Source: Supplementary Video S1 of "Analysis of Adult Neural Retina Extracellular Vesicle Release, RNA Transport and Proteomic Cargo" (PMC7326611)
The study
The authors culture neural retinas from adult wild-type C57BL/6J mice (3 to 6 months old) and study the extracellular vesicles (EVs) they release into the medium: their number, diameter, structure, RNA and protein cargo.

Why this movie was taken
It is a sample of the NanoSight NS500 recordings used for nanoparticle tracking, in which software follows individual particles to estimate diameter and concentration. The caption says it shows adult retina EVs released into culture medium, at 24 hours. By the methods, medium was spun to remove debris and the supernatant diluted 1:20 in PBS. No cells are filmed and no dye is described for this assay; bright spots on the dark field are laser light from particles in liquid. The instrument does not by itself tell EVs from other particles. Single greyscale panel, 98 frames. No clock or scale bar is visible in the frames seen, and frame interval and pixel size are not given.

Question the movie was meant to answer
How do individual particles in retina-conditioned medium appear and move in suspension?

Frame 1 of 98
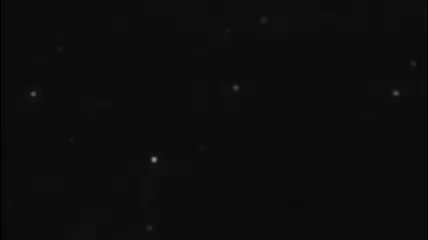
Adult mouse neural retina, made up of photoreceptors, other neurons and Müller glia, sheds membrane-bound vesicles into its culture medium, and this movie samples what has accumulated by 24 hours. In cells generally, such vesicles arise when multivesicular bodies fuse with the plasma membrane and release exosomes, or when the plasma membrane buds outward, and they can carry RNA and protein to other cells. Here the tissue is gone, so no release or uptake can be seen. The particles are suspended in cleared medium diluted in PBS, where collisions with water molecules should jostle them. Smaller particles diffuse faster, so tracking their random steps gives each a hydrodynamic diameter [PMC3280380].

The suspension is sparse, with roughly a dozen particles detectable and well separated, as the dilution intends. Four scatter laser light strongly and the rest are faint. Scattering rises steeply with size, so the brighter ones may be larger vesicles or aggregates, but refractive index and depth relative to the focal plane also matter; the faint ring around one bright particle suggests it is slightly out of focus. A spot's width reflects optics rather than vesicle diameter. Many may be EVs, but scattered light alone cannot tell them from protein aggregates [PMC12281464] or from lipoproteins of similar size, so the fraction is unknown. A single frame cannot yet show motion.

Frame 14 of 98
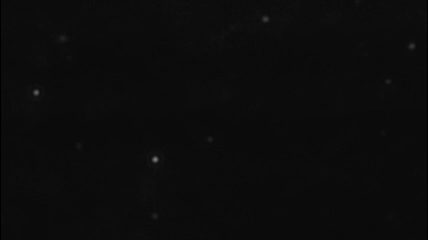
The retina-derived particles are diffusing: each follows its own irregular path, as expected from Brownian motion driven by water molecules, with no propulsion needed. The bright particle at the left wanders one way, then doubles back, and the brightest jitters but ends almost where it began. The brightest also stretches diagonally in frame 12 along its path and is compact again by 13, which suggests movement during the exposure rather than vesicle deformation or fission. Several others, including the pair at the right, end shifted toward the top while a faint one moves the opposite way, so a weak bulk drift may add to the random steps.

Particles also diffuse in depth. The bright central particle dims progressively and is lost by frame 12, while a faint neighbour above it brightens, then fades; both probably crossed the thin illuminated, in-focus layer, rather than lysing. This weakens brightness as a guide to vesicle size. The two brightest persistent particles have small net displacements, which would fit larger, slower-diffusing vesicles or aggregates, but tracks this short cannot establish that. No lasting contact or fusion is evident.

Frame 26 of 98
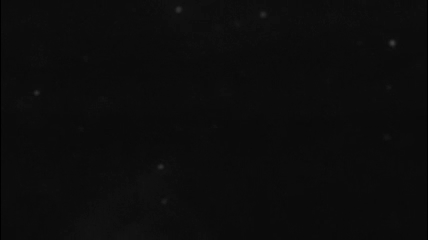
The retina-derived particles keep diffusing independently, and the weak upward drift I suggested earlier now looks less likely. The brightest one shifts downward on balance while the fainter one beneath it climbs, and of the pair at the right, one moves sideways and the other slightly down. Uniform flow would carry neighbours together. The lower two end closer but stay separate, so their approach needs no attraction.

The left particle ends almost where it began, whereas several dimmer ones travel farther. That would suit slower diffusion of a larger vesicle or aggregate, but the brightest also wanders, and net displacement of a single random walk is a poor measure of size.

Exchange with unseen fluid continues: one particle enters at the top from frame 20, another leaves there, and the faint central one fades. The two brightest dim and recover out of step before ending dimmer, so a common lighting change is not the whole cause; movement in depth, or tumbling of non-spherical particles, could contribute.

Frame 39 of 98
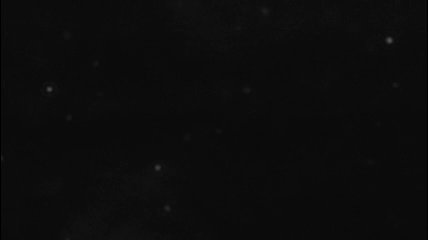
The retina-derived particles keep wandering independently, and the lower two now show that their earlier approach did not bind them: they come closest around frame 30, then separate to farther apart than at frame 26. Chance diffusion explains this without adhesion or fusion.

The left particle, previously a candidate slow diffuser because it had gone almost nowhere, now shifts inward, mostly between frames 33 and 37, which weakens that reading. The bright one at upper right swings sideways and returns, so its small net displacement hides a longer path. The left particle moves right while a faint neighbour moves left and up, again arguing against a dominant uniform flow.

The left particle also more than quadruples its scatter between frames 26 and 28, then dims, yet its core hardly changes width and its ring strengthens and weakens with it. A particle moving through focus should blur as it dims, so changing orientation or uneven illumination may contribute more here; growth is not needed. Exchange continues: one top particle fades near the edge, the lower right particle sinks and blurs, and a faint central one appears late. These gains and losses reflect movement through the observed layer, not vesicle release or destruction.

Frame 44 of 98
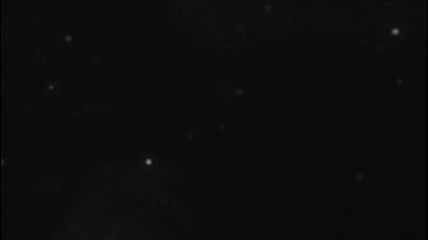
The retina-derived particles continue their independent Brownian wandering, and neighbours now sometimes step the same way. The upper-right pair both move up and outward, and the lower two both shift up and left, yet the faint particle at lower right travels down and left. A single uniform flow cannot produce all three. Chance agreement between short random walks is probably enough, although weak local convection is not excluded.

Depth exchange shows up as brightness changing out of step. The upper-left particle, barely detectable at frame 39, brightens by frames 41 to 42 and dims again, while the upper of the lower two brightens toward frame 44 as its partner fades almost to background. Each is probably crossing the focal layer separately; a vesicle need not grow, lyse or pass material to its neighbour. The left particle hardly moves but alternates between bright and dim in successive frames, so its momentary scatter is a poor guide to size; tumbling of a non-spherical vesicle or aggregate could contribute.

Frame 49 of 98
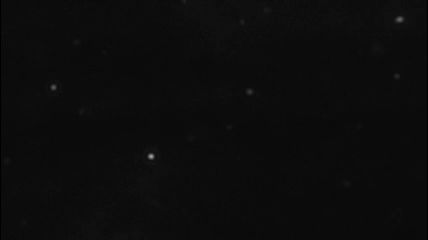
The retina-derived particles keep diffusing, and although a weak drift is possible, it is not established. Most particles in the left half and centre end farther right, but the upper-right particle climbs, the lower bright one's faint partner moves left, and the faint lower-right one keeps moving left and down, so the average shift is no larger than chance would give. The rightward steps are not synchronized either: the upper-left particle moves mainly by frame 46, the central one only after frame 47. That rules out one sudden shift of the fluid as the whole cause. Any drift must be subtracted before step sizes are converted to vesicle diameter.

Brightness keeps changing particle by particle: the upper-left particle dims abruptly at frame 47, the central one brightens by frame 49, and another enters at the top edge. Depth exchange could account for these, although a single-frame drop may also come from a particle changing orientation. The brightest peaks near frame 48, then dims. The upper-right spot briefly elongates, more likely from movement during exposure than from vesicle deformation or fission, since it remains a single spot.

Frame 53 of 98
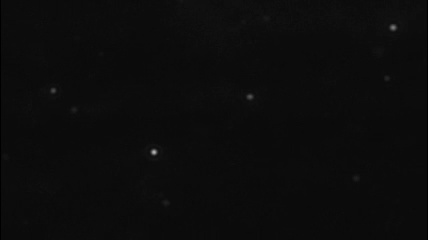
The retina-derived particles keep diffusing, and the weak rightward drift I proposed at frame 49 does not hold up as a uniform flow. The upper-right particle drops by frame 50 and then edges left with the particle below it. The faint neighbour of the left particle also jumps left, while the brightest and both lower particles shift right. Opposed slow convection could carry different regions in different directions, but independent random walks explain this as well. The lower-right particle now moves right and up, reversing its earlier course, as expected without propulsion.

The upper-right spot is round again from frame 50, so its elongation was transient, which favours motion during exposure over vesicle fission. Exchange through depth continues: the upper-left particle fades out by frame 53, as does a faint central one, while one near the bottom emerges gradually. The brightest, the left particle and its neighbour all peak at frame 52, so shared illumination may add to their brightness changes.

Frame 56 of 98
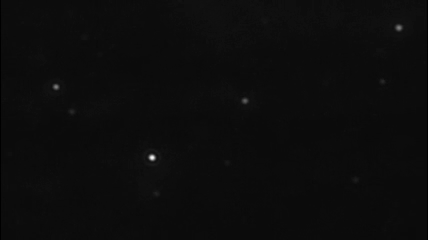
The retina-derived particles keep diffusing independently, now in directions that fit no single flow: the upper-right one moves outward while its neighbour slips left and down, the left particle rises as its faint neighbour sinks, and the central one moves left and down. The brightest descends while the faint particle below it climbs up and left, so the two close in but stay separate. Both hold course for three frames, which a random walk can do without attraction.

The faint lower particle travels more than twice as far as the brightest, as a smaller vesicle might, yet the equally faint lower-right particle ends almost where it began. Dim scatter therefore does not reliably mark fast diffusion.

The brightest strengthens through frame 55 and then eases, whereas the left particle brightens only at 56, so the shared illumination I suggested at frame 53 is not the main cause here. A faint particle appears below centre at frame 56, and one near the top fades, probably exchanging with unseen depths.

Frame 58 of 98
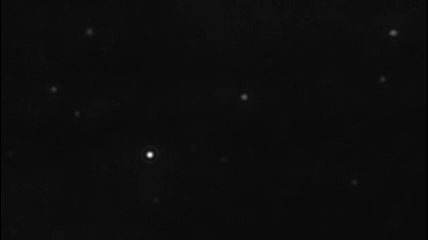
The brightest retina-derived particle and the faint one below it abandon the approach they had held up to frame 56: the brightest turns up and left, the faint one descends, and the gap between them widens. This supports chance diffusion over attraction or binding. The left particle and its neighbour also separate, moving in opposite sideways directions but both ending lower, so no single flow accounts for the tracks.

Brief elongation recurs in two particles, and each time the long axis matches the step just taken: the central one stretches diagonally at frame 57 and is round by 58, when the upper-right one stretches sideways as it moves inward. This strengthens the earlier reading of motion during exposure over vesicle deformation or fission.

Depth exchange probably continues, since the upper-left particle emerges steadily while the left one dims, mostly at frame 58. Their opposite changes argue against shared illumination.

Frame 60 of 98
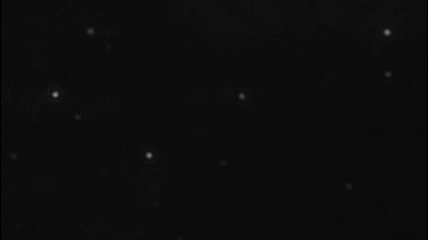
The retina-derived particles keep diffusing independently. The upper-right particle continues inward while the one below it climbs and moves outward, and the lower-right particle moves left and then down. The left particle and its neighbour both sink over these frames, but with other particles rising or shifting sideways this is more likely chance agreement or weak local flow than uniform drift.

I gave the brightness changes at frame 58 too much weight: the left particle's dimming lasted one frame before it flared at 59 and eased, and the upper-left one dipped and recovered rather than emerging steadily. The left particle also flickered around frame 44, so it may be a tumbling non-spherical vesicle or aggregate, though rapid movement in depth could look similar.

The brightest particle instead fades over both steps while barely moving sideways, and the faint one beneath it nearly disappears; both are probably leaving focus separately. None of this requires vesicle lysis or fusion.

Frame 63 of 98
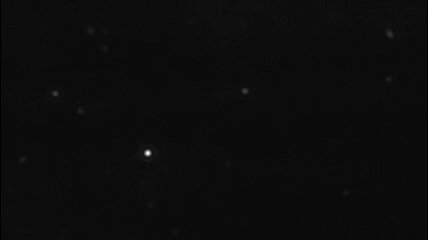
The retina-derived particles keep diffusing. The faint far-left one moves steadily inward, the central one climbs and moves right, and the lower-right one sinks mostly in the first step. The brightest strengthens and flares at frame 63, so my inference that its fading meant it was leaving focus does not hold.

The left particle stays nearly in place yet alternates bright, dim, bright, dim. A large, non-spherical particle, such as an aggregate, turning in the beam would fit: rotational diffusion slows with the cube of size, so a single small vesicle should turn too fast to flicker this way, although the frame interval is unknown. Rapid depth changes remain possible.

The upper-right particle dims and elongates on a steep diagonal at 63, although its last step was mainly sideways. This loosens the match between elongation and movement, but motion within the exposure or defocus could still explain it, and there is no sign of two particles separating. A faint particle appears near the top from 62, probably from unseen depth.

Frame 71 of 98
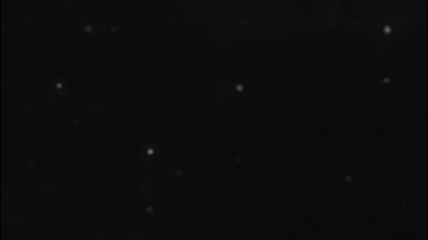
The retina-derived particles keep diffusing, and most of those tracked end higher, including the left and lower-right ones. However, the left particle's faint neighbour, the far-left one and the faint one below the brightest all sink, so weak local flow is possible but uniform drift does not fit.

The brightest stays within a small patch, as a large vesicle or aggregate might. Yet the much dimmer particle below the upper-right one has a similarly small net displacement, so size cannot be ranked from this interval.

The brightest stays intense through frame 67, eases slightly, then dims sharply by 70 and remains dim, while the central particle dims and recovers and the upper-right one brightens at 64. Separate depth changes probably explain this, with tumbling possible. An upper-left particle blinks: it vanishes at 66, returns nearly in place at 67, almost vanishes again at 68 and is back at 69. Repeated recovery argues against lysis, and such fast switching could reflect changing orientation or uneven illumination as well as depth. A faint particle also emerges near the brightest, clear by 66, probably from unseen depth.

The upper-right particle is compact and single again from 64, so its earlier elongation was not fission.

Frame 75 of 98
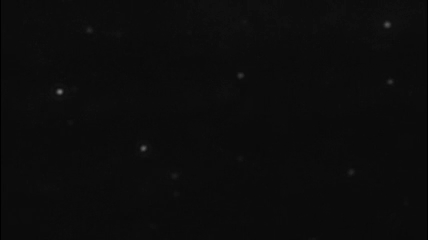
The retina-derived particles keep diffusing, though their tracks now differ by region. Most at the left end lower, while the central, upper-right and lower-right ones rise. Opposed slow convection could contribute, but the brightest rises among sinking neighbours and the particle below the upper-right one ends slightly lower, so independent random walks remain sufficient.

The brightest also leaves its former patch, moving left in successive steps, which weakens the case for it as an unusually slow, large vesicle or aggregate. The dimness I called lasting at frame 71 did not hold: it brightens at 72, then eases by 75. The left particle instead brightens only at 75, so shared illumination is not the main cause.

The central particle stretches sideways as it steps right at 73, again supporting motion during exposure over deformation.

A new faint companion becomes distinct beside the left particle at 73, about three spot widths away, while that particle's older neighbour remains well below both. The bottom particle sinks steadily and nearly disappears, and the far-left one fades by 74. A faint particle emerges beneath the brightest's lower neighbour by 74; these are probably depth exchanges, not lysis or fission.

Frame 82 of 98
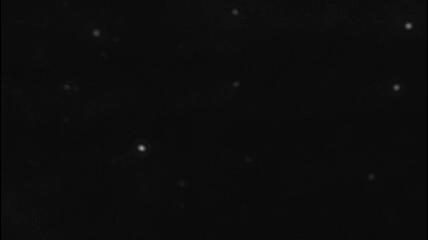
The retina-derived particles keep diffusing, perhaps with a weak rightward drift added. The three on the right all end farther outward, and the upper and lower ones advance in nearly every step. The left and upper-left ones also shift right, yet the central one goes right and then back left as it sinks, and one near the top moves up and left. Uniform flow therefore still does not fit, but regional convection could bias the tracks and would need subtracting before sizing.

The left particle and the faint companion that appeared beside it at 73 come close around frames 79 to 80, about two spot widths apart, then part slightly and remain two spots, so no fusion is evident. The older neighbour takes no part and stays well below them. The left particle brightens to 77 and then fades until it is only modestly brighter than that companion. This looks more sustained than its earlier flicker, so it is probably leaving the illuminated, in-focus layer, though slow tumbling is possible. The brightest and the second right-hand particle strengthen meanwhile, excluding shared dimming. The top particle's emergence from 77 probably reflects arrival from another depth.

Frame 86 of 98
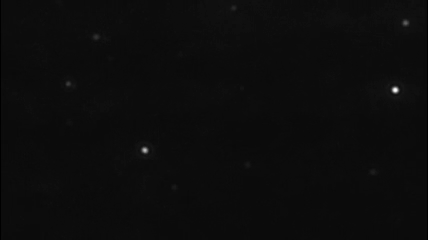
The retina-derived particles keep diffusing, and the outward drift I suspected on the right has not lasted: the upper two there end slightly inward, while the lower one moves outward to frame 84 and then falls back. Random walks remain sufficient.

The second right-hand particle gains scatter through the interval and now outshines the long-standing brightest one. Its sharp rise between 82 and 84 comes with little sideways movement, so it is probably moving into the best-lit, in-focus depth rather than growing, though slow reorientation could contribute. The central particle fades almost completely, and the top and upper-left ones weaken, so illumination has not risen overall. The strengthening particle stays compact as its ring becomes clearer, so a ring by itself need not mean strong defocus; ordinary diffraction can produce one.

The left particle and its new companion nearly overlap at 86, leaving one spot with a faint shoulder. The companion's offset has kept changing, so the two have not been moving as a rigid pair. They may simply lie at different depths along one line of sight, so this does not establish contact or fusion.

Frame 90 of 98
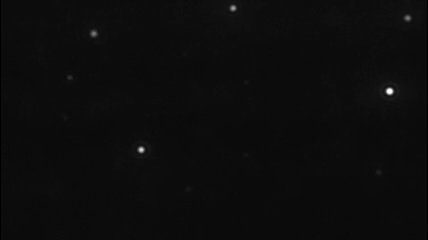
The retina-derived particles keep diffusing, and the left particle and its faint companion still look unfused. At frame 88 a faint patch lies just beneath the spot and separate from it, then is lost by 89. It is probably the companion, passing to the other side and fading into unseen depth or into the left particle's own ring, so the overlap at 86 need not mean contact. The older neighbour stays well below.

Six particles, from the far left to the upper right, end higher, so a weak upward bias is possible. However, the top one holds its place, the second right-hand one ends slightly lower, and the brightest edges left while the faint one below it moves right, mostly at 90. Independent walks still suffice.

The second right-hand particle's gain was not a steady approach into focus, as I suggested at 86: it dims through 89, then flares at 90. Slow reorientation of an aggregate or rapid depth movement could do this. The brightest does not dim with it and the top particle strengthens from 88, so shared illumination is not the main cause.

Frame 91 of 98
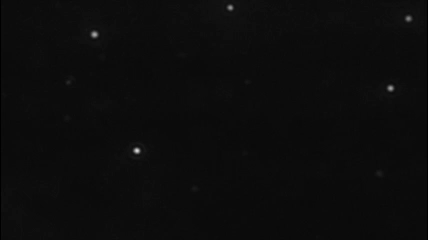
The retina-derived particles take one more set of independent diffusive steps, and the second right-hand particle's flare at 90 proves brief: it dims to about half while shifting only slightly upward. Loss of scatter this fast, without matching sideways travel and without the spot broadening, suits reorientation of a non-spherical aggregate somewhat better than a quick excursion in depth, and does not call for shrinkage or lysis of a vesicle. The brightest keeps most of its scatter and the upper-left one gains clearly, so shared illumination does not explain it. The particle's ring weakens along with its centre, as expected for ordinary diffraction.

The brightest steps farther left and the faint one below it farther right, continuing their opposite courses from 90, so uniform flow still does not fit.

The left particle sinks and dims, and a faint patch appears just above it. This may be its lost companion returning from unseen depth or movement during exposure; one dim frame cannot establish fission or decide which spot is which.

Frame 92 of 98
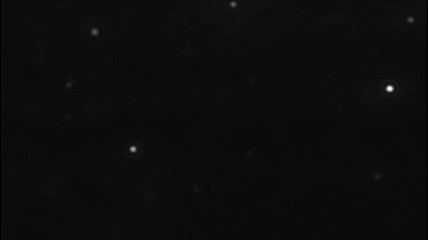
The retina-derived particles keep diffusing, and the second right-hand one flares again after its dim frame at 91 while hardly moving sideways. Bright, dim, bright over three frames recalls the left particle's earlier flicker, and fits slow reorientation of a non-spherical aggregate somewhat better than repeated trips through focus, though depth jitter remains possible. The brightest, top, upper-left and upper-right particles all dim meanwhile. A drop in illumination could contribute to those, but cannot explain the flare.

The faint patch above the left particle persists and shifts with it, keeping nearly the same offset. One shared step is too little to show attachment: it may be the companion seen since 73, now on the other side, a second particle attached to the left one, or part of the left particle's own ring. Two dim frames cannot separate these.

Most faint particles step right, but the brightest and lower-right ones move left, so uniform drift still does not fit.

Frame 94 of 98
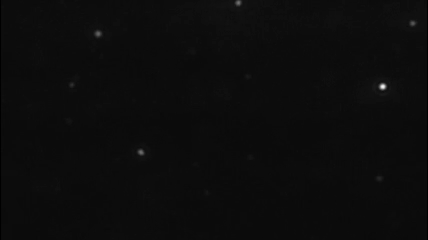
The retina-derived particles keep diffusing, with a shared rightward tendency in the left half: the brightest, upper-left, top and left ones and the faint particle below the brightest all end farther right. The second right-hand particle instead moves left, mostly at 94, and the central one ends left and higher, so uniform flow does not fit. Weak local convection or chance agreement could.

The brightest reverses its earlier leftward course, as a random walk may. It dims and stretches sideways at 93, then stretches diagonally at 94, each time along its latest step, supporting motion during exposure over deformation or fission.

The second right-hand particle stays intense through 93 and eases only slightly, so the alternation I weighed at 92 has not continued. Tumbling need not be regular, but its depth may explain this equally well.

The faint patch beside the left particle weakens, and its separation widens from just over one spot width to about two. That favours a separate, unattached particle, probably the companion, over an attached one, but the dim signal cannot settle it.

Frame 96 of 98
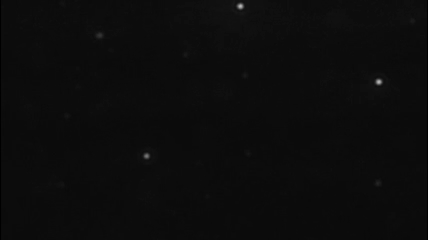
The retina-derived particles keep diffusing, and the rightward tendency I saw across the left half at 94 no longer holds for all. The brightest, top and upper-left particles end farther right and lower, but the left particle's older neighbour moves left and up, mostly at 96. The central one swings right and down, then doubles back past its start, as a random walk may.

The second right-hand particle strengthens at 95 almost in place, then dims as it takes a large inward, upward step at 96. Moving through the best-lit depth would explain this, though slow reorientation remains possible. The upper-right particle fades over both steps to near background while the top one gains, so shared illumination cannot explain both.

The left particle and its faint patch are almost lost by 95, probably to another depth, leaving one barely detectable spot, so whether the patch was a separate particle stays unresolved. The brightest is round again, supporting motion during exposure at 94 over fission.

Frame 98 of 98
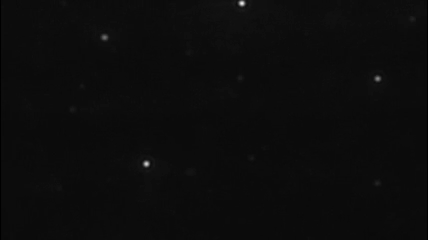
The retina-derived particles are still diffusing independently when the recording ends. The brightest sinks in both steps, the second right-hand one ends higher, the upper-left one moves right and the central one goes left and down. The faint lower-right particle finishes almost where it started while the brightest travels much farther, so scatter again fails to predict a short-term displacement, and only longer tracks can yield diameters.

The second right-hand particle dims mostly at 98, just as the brightest strengthens, and the upper-left one gains too. These opposite changes fit separate movement in depth or slow reorientation better than shared illumination. Two faint spots remain on the left at 98. The lower is the left particle's older neighbour, which has been there throughout; the upper continues in small steps from where the left particle faded, so it is probably that particle or its companion regaining a little scatter.

Across the movie, no fusion, fission or lysis is established. The particles behave as passive suspended bodies, as EVs should, but protein aggregates or lipoproteins would too; motion alone cannot show they are EVs.

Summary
The adult mouse retina sheds vesicles into its medium, but the tissue and release are not filmed. This movie samples cleared, diluted medium collected at 24 hours. From frame 1 to 98, roughly a dozen or more detectable particles wander irregularly and independently, as expected when water molecules buffet passive bodies. Apparent drifts, such as rightward at frame 49 and outward on the right by 82, did not persist, and on average the particles' steps are uncorrelated with one another. The faint lower-right particle, which travels farthest, is the one clear case of steps that tend to continue, so weak local convection remains possible.

Particles also seem to move in depth: the original central one disappears by frame 12, and the left one is almost lost by 95. Close neighbours part again: the lower two approach until about frame 30 and separate by 39. A faint companion appears beside the left particle at 73, nearly overlaps it at 86, and probably shows as a separate patch at 88 and 94; the left particle's older neighbour stays distinct below. The left particle flickers around frames 44 and 58 to 63, the upper-left one blinks at 66 and 68, and the second right-hand one flares at 90 and 92. No lysis, fusion or fission is established.

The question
The movie answers the question clearly for appearance and general motion, but only partly for EVs themselves. Individual particles appear as compact, separated points that differ widely in scatter, sometimes ringed by diffraction or defocus (frames 1, 63, 90). They take irregular, reversing paths with no sign of propulsion or sustained common flow (14, 39, 53, 58, 98), and for most the mean squared displacement grows roughly in proportion to elapsed frames, as in diffusion. They brighten, fade, enter and leave independently (12, 66 to 69, 95). Brief elongation at 12, 57 to 58 and 93 to 94 is probably motion during exposure. Without frame interval and pixel size, I cannot derive diameters, and one recording gives no reliable concentration. Scatter and motion cannot distinguish EVs from protein aggregates [PMC12281464] or lipoproteins.

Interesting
First, two particles flicker strongly with little sideways movement (left, frames 58 to 63; second right-hand, 88 to 92), and their spots do not broaden when dim, as they should if they were leaving focus. The brightest instead varies more gradually. The flickering ones could be non-spherical vesicles or aggregates turning. Confidence is low to moderate, since uneven illumination or depth movement could contribute. Depolarized scattering with three-dimensional tracking, and cryo-electron microscopy of the same preparation, would test this.

Second, scatter does not predict mobility. The brightest particle finishes close to its frame 1 position, but its frame-to-frame steps are no smaller than those of the dimmer left and upper-left ones, so it returned by chance rather than by being slow. Mean squared steps differ about 2.5-fold between particles, with no relation to brightness. Confidence is moderate for these tracks, low for the population, because faint spots are harder to locate. Drift-corrected displacements from many calibrated tracks, with size fractionation, would help.

Third, close approaches gave no evidence of a bound pair (26 to 39; 73 to 94), suggesting little stickiness at this dilution. The left particle's companion stays near it for about 20 frames, but their separation changes about as independent walks would. Confidence is low to moderate, because the spots may lie at different depths. Mixing two differently labelled EV preparations across concentrations, with detergent and protein-aggregate controls, would test sticking and membrane identity.

